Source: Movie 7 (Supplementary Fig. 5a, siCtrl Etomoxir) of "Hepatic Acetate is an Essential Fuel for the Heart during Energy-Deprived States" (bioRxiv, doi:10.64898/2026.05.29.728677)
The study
The authors ask which circulating nutrients the mouse heart can use when energy is scarce, focusing on acetate and on Acss1, the mitochondrial enzyme that converts acetate to acetyl-CoA. They use perfused hearts, fasted mice and cultured cardiomyocytes.

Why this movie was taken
It is one condition in a set comparing control and Acss1-knockdown cells, with or without added acetate. Primary cardiomyocytes from neonatal mice (postnatal day 1-3) were transfected with non-targeting control siRNA and cultured for 24 h in glucose-free medium with 40 µM etomoxir, to limit use of glucose and fatty acids. The file name mentions no acetate, so this is probably the condition without it, but that is not stated. Single panel, transmitted light on an inverted microscope; no fluorescent marker is described. The printed clock runs from 00:00:00 to 00:00:15, read here as 15 s. Scale bar 20 µm according to the figure legend.

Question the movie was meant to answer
Do control-siRNA cardiomyocytes beat spontaneously under these conditions, and if so, how often and where in the field?

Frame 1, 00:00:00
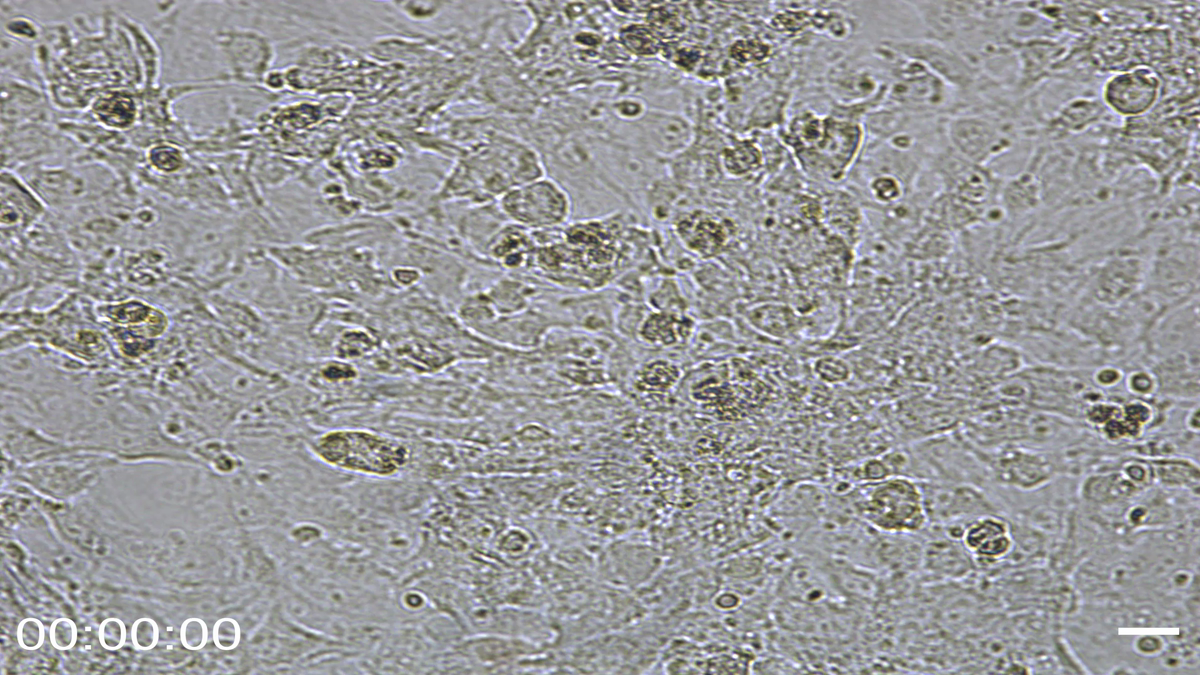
These primary neonatal mouse heart cells form a patchy, mostly attached layer after 24 h without glucose and with etomoxir. Neonatal cardiomyocytes in culture typically fire their own action potentials. Each one lets calcium in and triggers its release from the sarcoplasmic reticulum, so myosin pulls on actin and the cell shortens; gap junctions can pass the excitation to neighbours. Myosin, the calcium pump SERCA and the sodium pump all consume ATP, so beating depends on fuel supply.

Etomoxir inhibits CPT1, which admits long-chain fatty acids to mitochondria, and without glucose in the medium the cells must lean on glycogen, amino acids or other remaining substrates. Control siRNA should leave Acss1 in place, but it needs acetate to make acetyl-CoA, and probably none was added here. The test is whether these cells still contract.

Many cells remain thinly spread and touching, with granular cytoplasm, so the layer has not collapsed. Among them sit rounded, dark-granular cells and clusters, probably stressed or dying, though handling or isolation damage could look the same. The flattest cells may be fibroblasts; without a marker, identity is uncertain. A single frame cannot show beating: that requires repeated shortening and relaxation, with neighbours tugged along.

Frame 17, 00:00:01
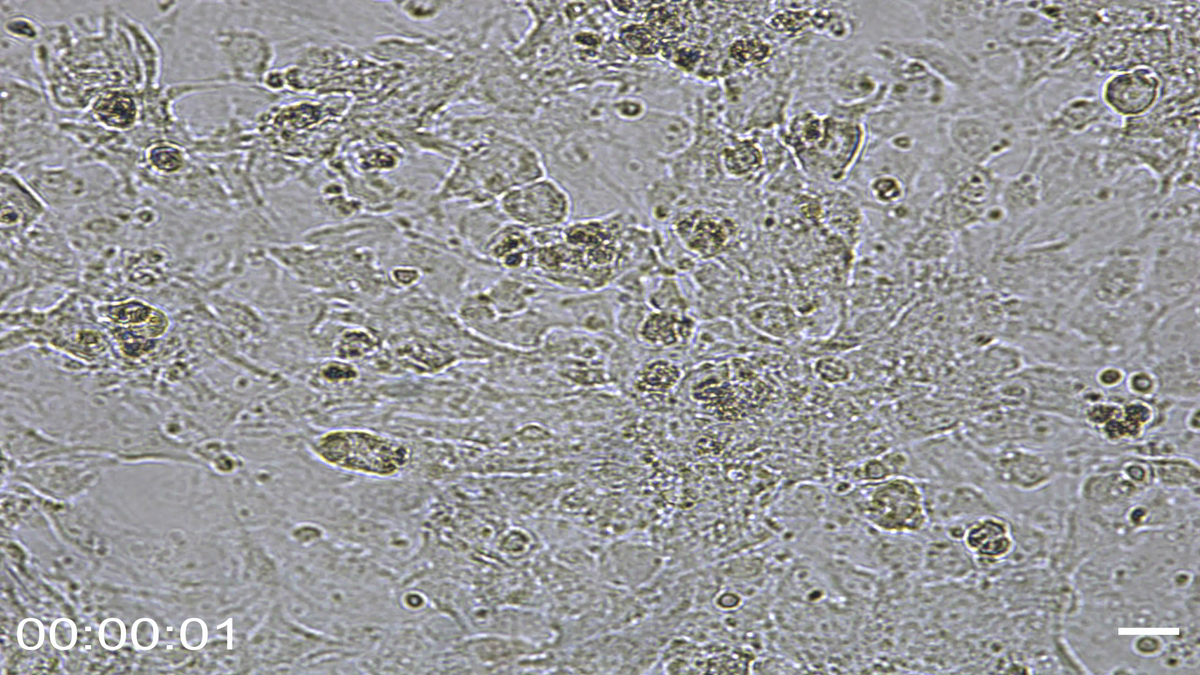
A few cells twitch in this first interval, weakly and each on its own. At about 1.4 s a small spot at the border between a flat, smooth cell and its granular neighbours is tugged by roughly 0.15 µm, with a similarly faint tug in a separate granular strand. At about 1.8 s a spread cell beside the large dark-granular cell of the central sheet draws together by about 0.5 µm from both sides. Each recoils within about a quarter of a second. That brief, converging pull is what myosin shortening after a calcium transient would produce, so these are probably isolated cardiomyocyte twitches, although nothing here reports calcium or voltage.

The tugs fade within several micrometres, and most of the central sheet and the elongated granular cell beside it stay still, so excitation is not sweeping through the layer. Several small rounded bodies, including one beside the loose dark cluster, shift or jitter without pulling attached cells; they are probably loose in the medium. The intact, attached layer argues against wholesale cell loss as the reason so few cells move.

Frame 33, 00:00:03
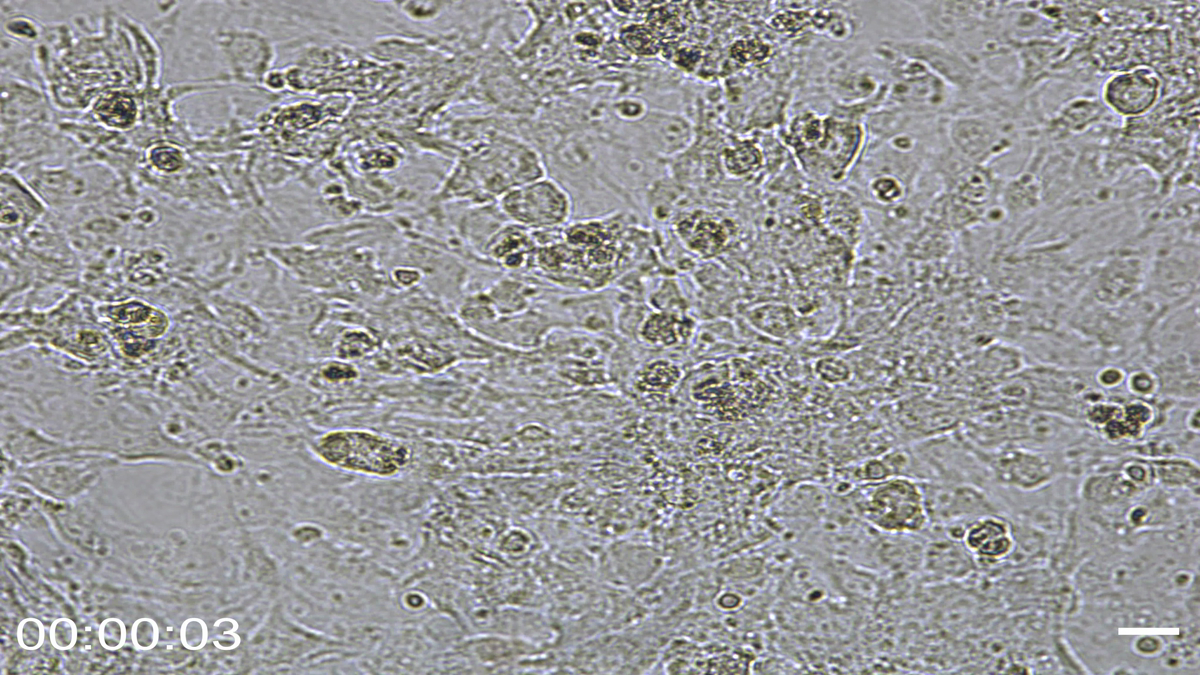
The same border spot twitches again at about 3.6 s, roughly 0.17 µm and about 2 s after its first tug, then recoils. Return to the same place suggests one cell with its own trigger rather than a passing disturbance. Everywhere else the layer stays quiet: most of the central sheet and the elongated granular cell do not shorten, the spread cell that drew together earlier does not repeat, and the fine process leading to a nearby small body is not tugged.

Low fuel could leave most cells silent without killing them. In heart cells generally, falling ATP opens KATP channels, which hold the membrane near rest; full activation silenced automatic firing in stem-cell-derived ventricular cells (PMC9274113). Whether that happens here is a guess, as nothing reports ATP or voltage. Severe ATP loss would instead lock myosin onto actin in rigor; the spread cells show no new sustained shortening, so no contracture wave is developing now. The already rounded cells could have contracted earlier or simply died.

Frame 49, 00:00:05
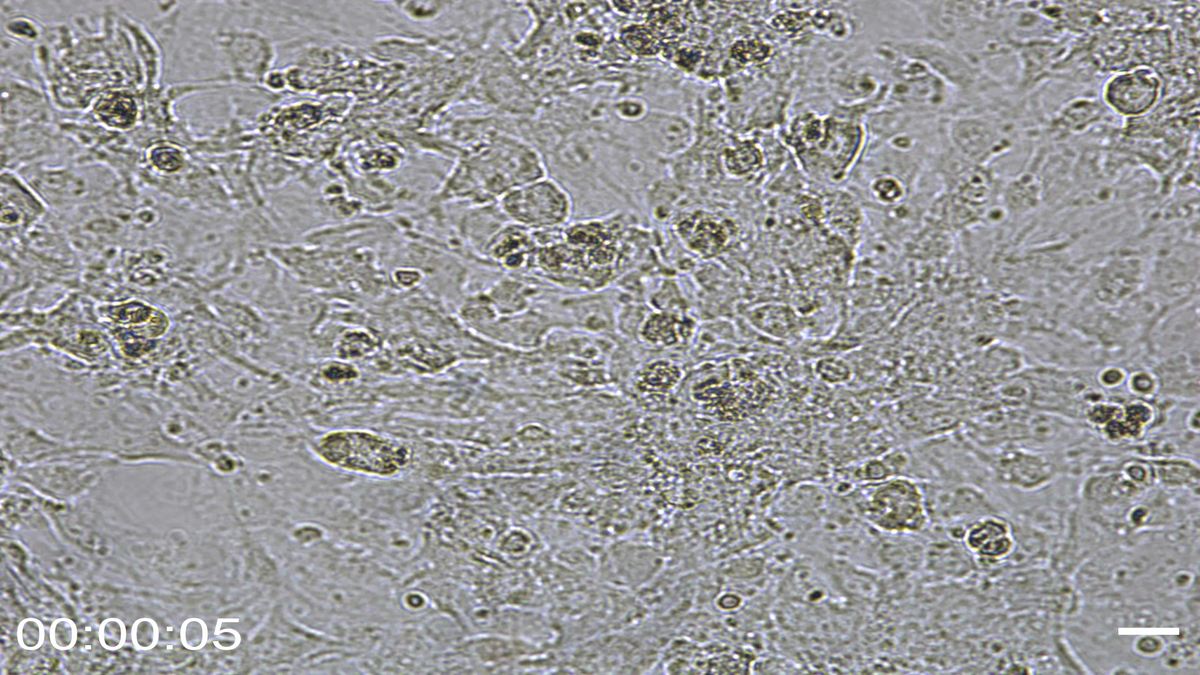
No attached cell twitches in this interval; the border spot that moved twice now stays still for about 2 s. The central sheet, the elongated cell and the fine process keep their shape and spacing. Several small rounded bodies jitter or drift without pulling attached cells, so they are probably loose.

The pause fits slow, irregular activity more than complete electrical silence. Isolated embryonic mouse cardiomyocytes in ordinary culture can average anything from 0.12 to 5.3 s between beats (PMC8178324), so one quiet stretch of this length is not unusual for a single cell. What is unusual is how few cells take part. In neonatal cultures generally, a firing cell can drive coupled neighbours through gap junctions; the earlier twitches stayed local, so the neighbours are probably uncoupled, not excitable, not able to shorten, or not cardiomyocytes. Fuel limitation is a plausible cause, but culture damage could give the same picture.

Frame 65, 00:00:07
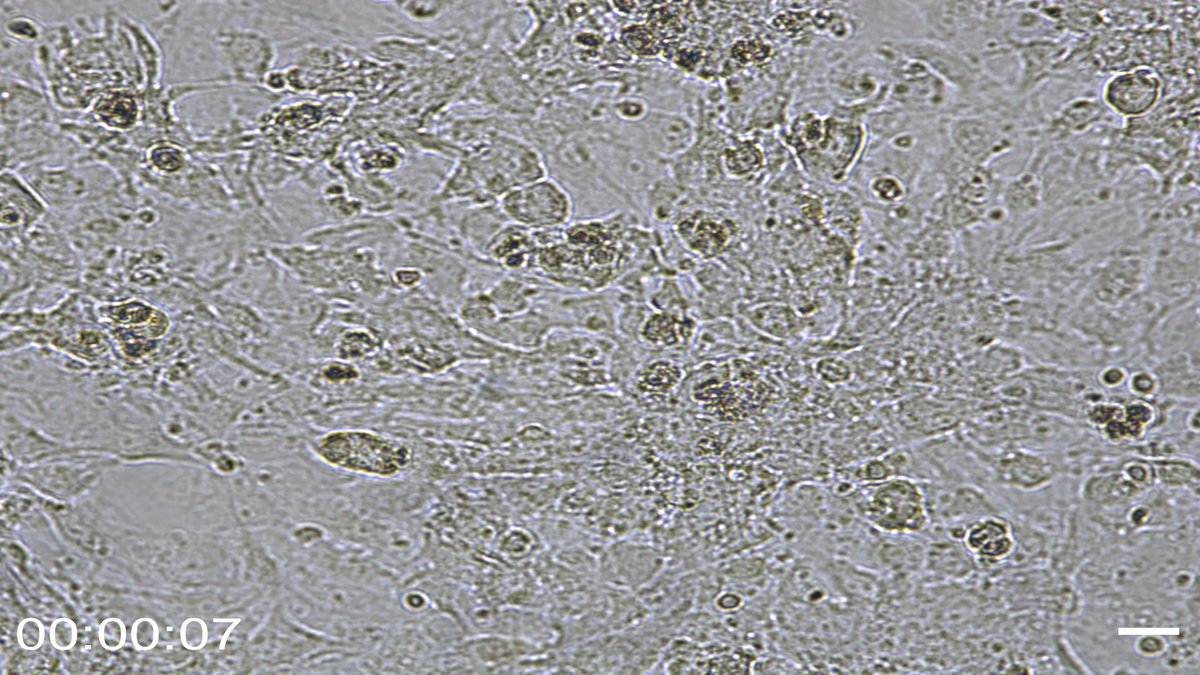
The cells stay mechanically quiet to about 7 s, nearly half the recording. The border spot has now been still for about 4 s, longer than the 2 s between its first two twitches, so its activity is irregular rather than a steady beat. The elongated granular cell keeps its length and outline, the central sheet holds its texture, and the fine process beside the clear gap is not pulled.

If any of the cells that have not moved beats regularly, its interval is probably longer than about 7 s, or fewer than roughly nine beats a minute, unless its twitches are too small to detect. That is well below the rates common in other neonatal mouse cultures. The elongated cell also does not slowly shorten, so it shows no sign of entering rigor during this interval. Quiescence with preserved shape would fit cells that still have enough ATP to keep myosin detaching from actin but are not firing, though this is a guess; non-muscle cells would look equally still.

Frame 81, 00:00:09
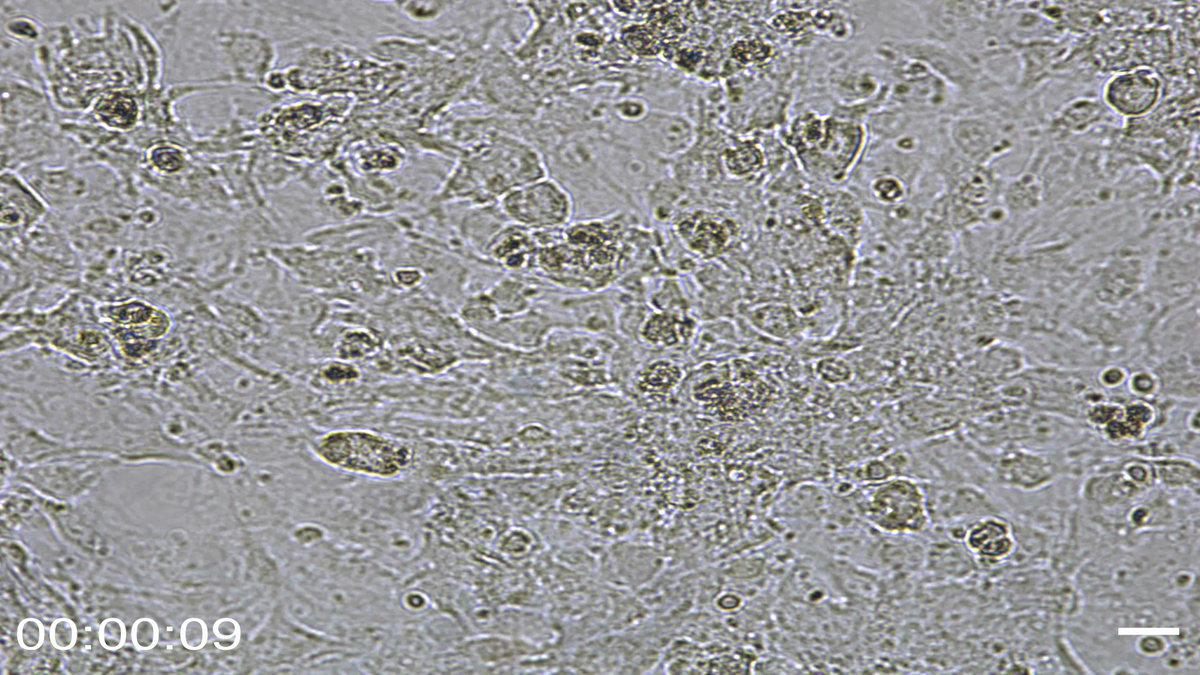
The border spot twitches a third time at about 8.4 s, again by only about 0.16 µm and after a gap of nearly 5 s. Its intervals so far, about 2 and 5 s, are too uneven for a steady pacemaker. The rest of the layer stays quiet: the elongated granular cell keeps its length, and neither the central sheet nor the process ending beside the clear gap is tugged.

Two sources could drive such small, irregular twitches. The cell may fire an occasional action potential, or its sarcoplasmic reticulum may leak calcium on its own. In other heart cells, a failing sodium pump raises sodium, lets calcium build up and overloads the reticulum, giving waves that make a cell ripple or writhe. No cell shows such creeping movement; the faint shading that glides steadily over the spread cells near the elongated cell, at about 5 µm/s, crosses cell borders unchanged and is probably out-of-focus material in the medium. This gives little support to widespread calcium overload, but calcium imaging would be needed to tell one trigger from the other.

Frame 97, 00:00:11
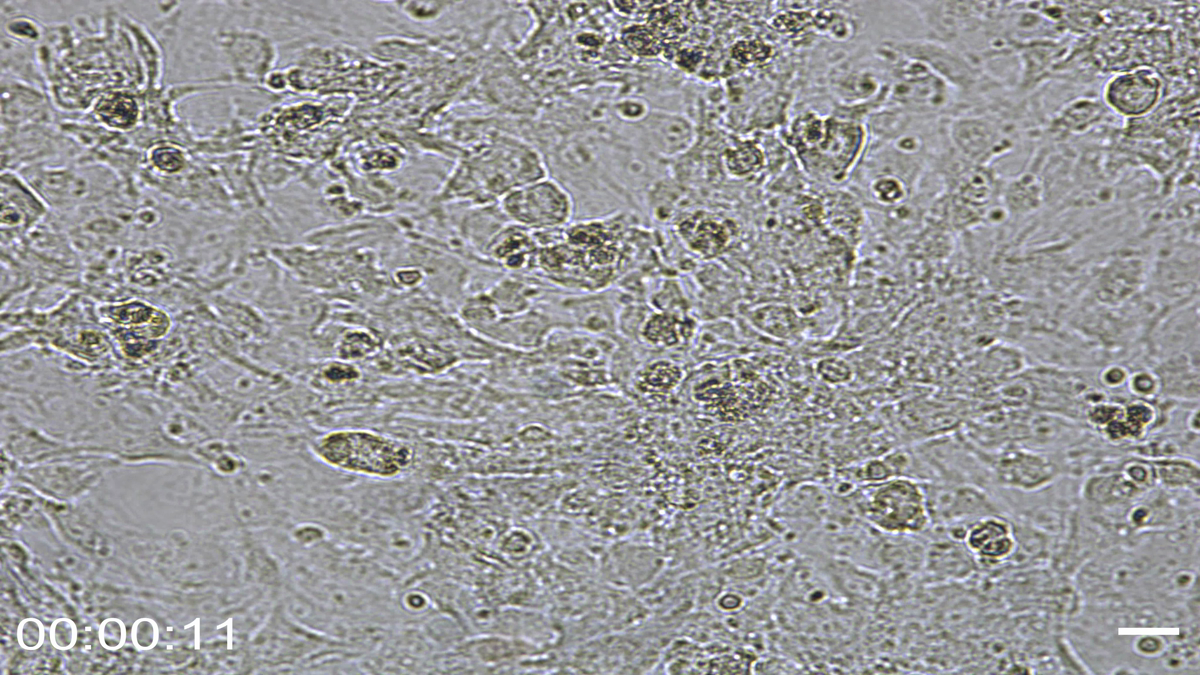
The border spot twitches a fourth time at about 10.7 s, and this is its strongest: it moves by nearly 0.4 µm and drags the flat cell around it over a zone roughly 12 µm across before recoiling at once. It follows the previous twitch by little more than 2 s. The pull on surrounding material shows that force is being passed through the cell or its attachments, yet no neighbour answers with its own contraction, and the elongated cell and central sheet show no twitch and recoil.

This spot therefore probably still has working myofilaments and calcium release, at least at times. In neonatal cardiomyocytes generally, automatic firing depends on slow inward currents and rhythmic calcium release bringing the membrane to threshold, so a modest fall in energy could silence this drive in most cells while leaving the myofilaments usable. That is a guess here; electrical pacing would test it by asking whether the still cells shorten when excited. Control siRNA leaves Acss1 in place, but comparison with fuelled cells is needed to judge whether fuel shortage, rather than culture damage or few cardiomyocytes, explains the stillness.

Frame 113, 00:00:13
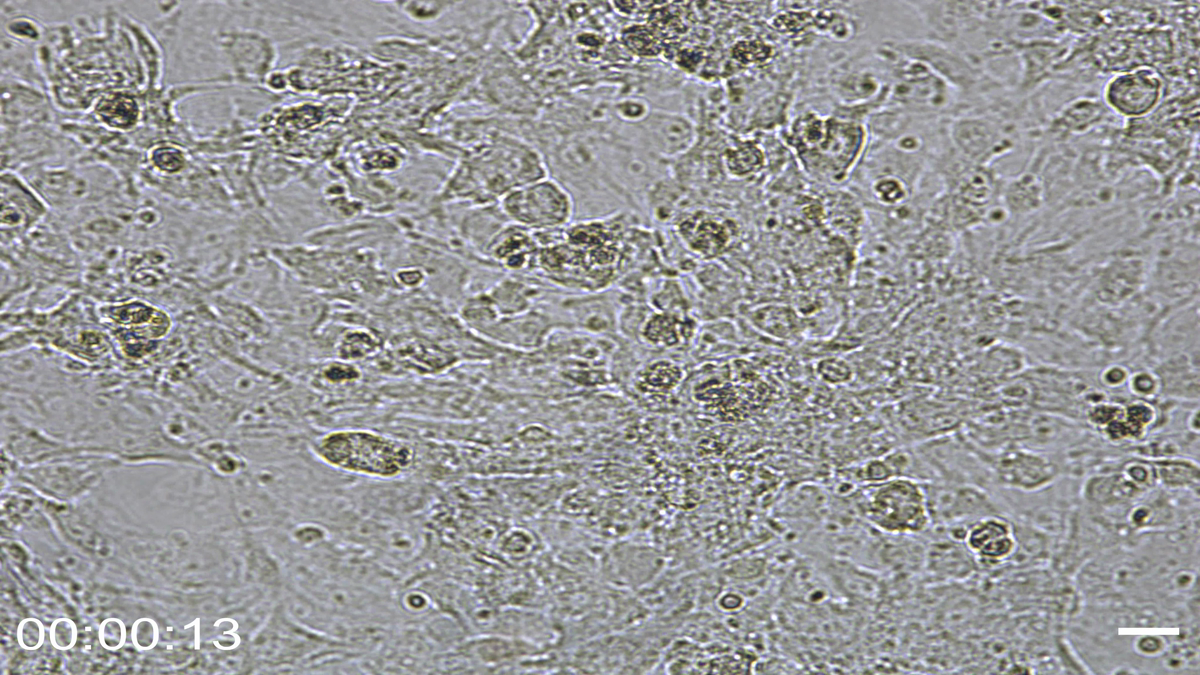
No attached cell twitches between about 11 and 13 s. The border spot is quiet again, as between its earlier twitches, while the elongated granular cell keeps its length and the central sheet and its borders show no twitch and recoil. Among cells that have never moved, a regular beat would now probably have to be slower than about five per minute, or too small to see.

No spread cell visibly rounds up, blebs or detaches over this interval, so the stillness is not accompanied by new, rapid injury. In heart muscle generally, contraction and the calcium pumping that follows it take most of the ATP, so a cell that stops or rarely beats can spend what remains on sodium pumping and holding its volume. Such a low-demand state would fit the spread cells here, but this is a guess: 13 s is too short to judge slow decline, and fibroblasts or cells already dead would also keep their shape.

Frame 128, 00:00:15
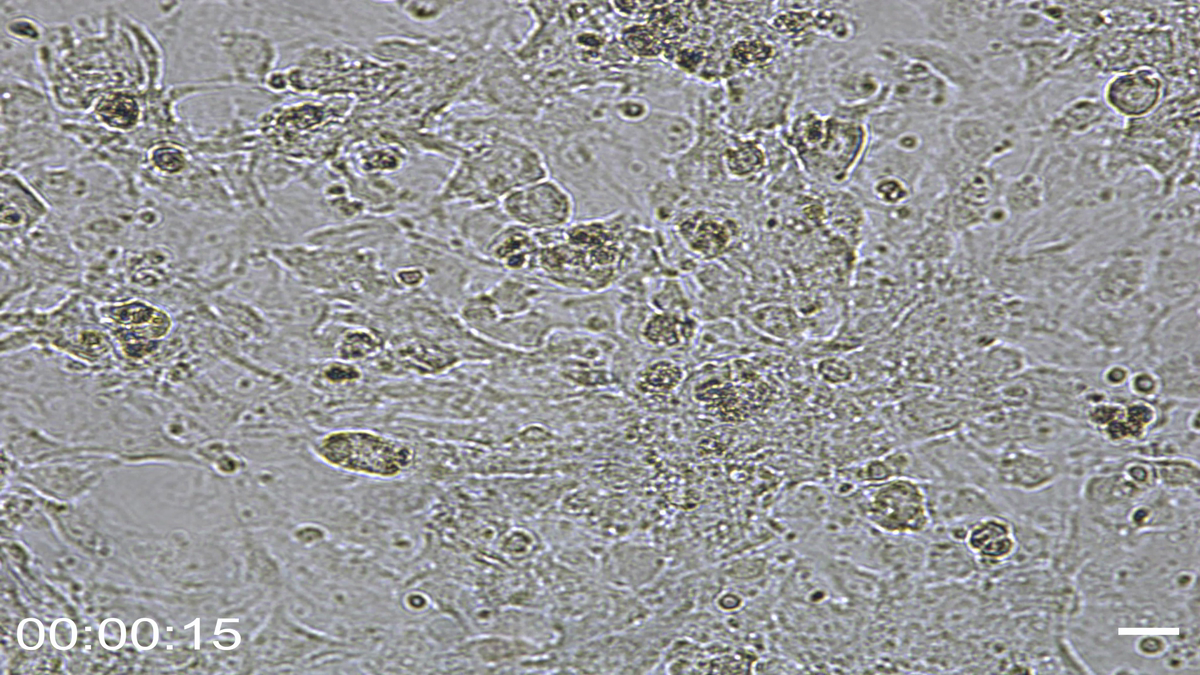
The layer ends almost still. No clear twitch and recoil occurs in this interval; the border spot shifts faintly in the last frame, but the movie stops before any recoil could be seen. The elongated granular cell, the central sheet and the attached rounded cells do not shorten, while several small loose bodies, including the one by the dark cluster, continue to drift or jitter.

For the movie's question, control-siRNA cells show no sustained or coordinated beating here. One spot gave four brief twitches in 15 s, about 16 per minute at uneven intervals of 2 to 5 s, and two other places each moved once. The remaining cells, if they beat regularly, probably do so less than about four times a minute or too weakly to detect.

Fuel shortage remains plausible but unproven. Acetate offers a direct test because it needs neither glycolysis nor CPT1: Acss1 can turn it into acetyl-CoA inside mitochondria, feeding the TCA cycle and ATP production. If added acetate restored beating in control cells but not after Acss1 knockdown, that would point to a reversible fuel limit. If it failed in both, too few cardiomyocytes, culture damage or another block would become likelier.

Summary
Neonatal cardiomyocytes usually beat when spontaneous action potentials trigger calcium release and myosin shortens the cell; pumping calcium and sodium back then costs more ATP. Here, without glucose and with etomoxir blocking long-chain fatty acid entry into mitochondria, the cells must rely on other fuels.

At 0 s they form a patchy, attached layer, with rounded granular cells among the spread ones. Over 15 s almost all of it stays still, but not quite all. One spot at the border of a flat, smooth cell twitches at about 1.4, 3.6, 8.4 and 10.7 s, by roughly 0.15 to 0.4 µm. A spread cell beside the large dark-granular cell of the central sheet draws together once, by about 0.5 µm, at 1.8 s, and a granular strand is faintly tugged once. Each recoils within about a quarter of a second and recruits no neighbour. The elongated granular cell and most of the central sheet do not shorten, and no slow contracture, rippling or new blebbing appears. Several small loose bodies jitter or drift, and the whole field creeps by just under 1 µm.

The preserved layer with rare, weak twitches suits living cells that seldom fire, perhaps short of energy. That cause is a guess: non-muscle, damaged or dead cells could look equally still.

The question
Barely: there is no sustained or coordinated beating. One border spot twitches about 16 times a minute at uneven intervals, and two other places move once each. This covers every frame, about eight per second. Movements well under about 0.2 µm could still be missed, and one short field cannot represent the culture.

The paper's other movies give context. Control-siRNA cells with glucose, or with etomoxir plus acetate, move strongly over most of the field, by about 1 µm or more and at an apparent 3 or so beats per second; faster beating could look like this at the same frame rate. Another etomoxir movie shows a patch that twitches only now and then, much as here. Acss1-knockdown cells with etomoxir show no strong beating, with or without acetate. These single fields fit a fuel limit that acetate relieves through Acss1, but I did not see the knockdown cells with glucose, and nothing measures ATP.

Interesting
First, the border spot twitches repeatedly at uneven intervals without recruiting its neighbours. It could be an occasional action potential in one poorly coupled cell, or calcium leaking locally from an unstable sarcoplasmic reticulum. I am confident of the movement, less so that it is a cardiomyocyte. Calcium and voltage imaging, then troponin T and connexin 43 staining, would separate these.

Second, the central sheet and several compact cells contain many refractile granules. These could be lipid droplets stored because etomoxir blocks fatty acid oxidation, or vacuoles, lysosomes or mitochondria. My confidence in lipid is low. BODIPY, LysoTracker and mitochondrial dyes, with and without etomoxir, would test it.

Third, the elongated granular cell stays compact and sharply outlined among flat neighbours. It could be a resting, weakly attached cardiomyocyte, one already held in contracture, or a dying cell. I am confident of its steady shape, but not of its identity or state. Electrical pacing with calcium imaging, followed by sarcomere staining, would distinguish them.

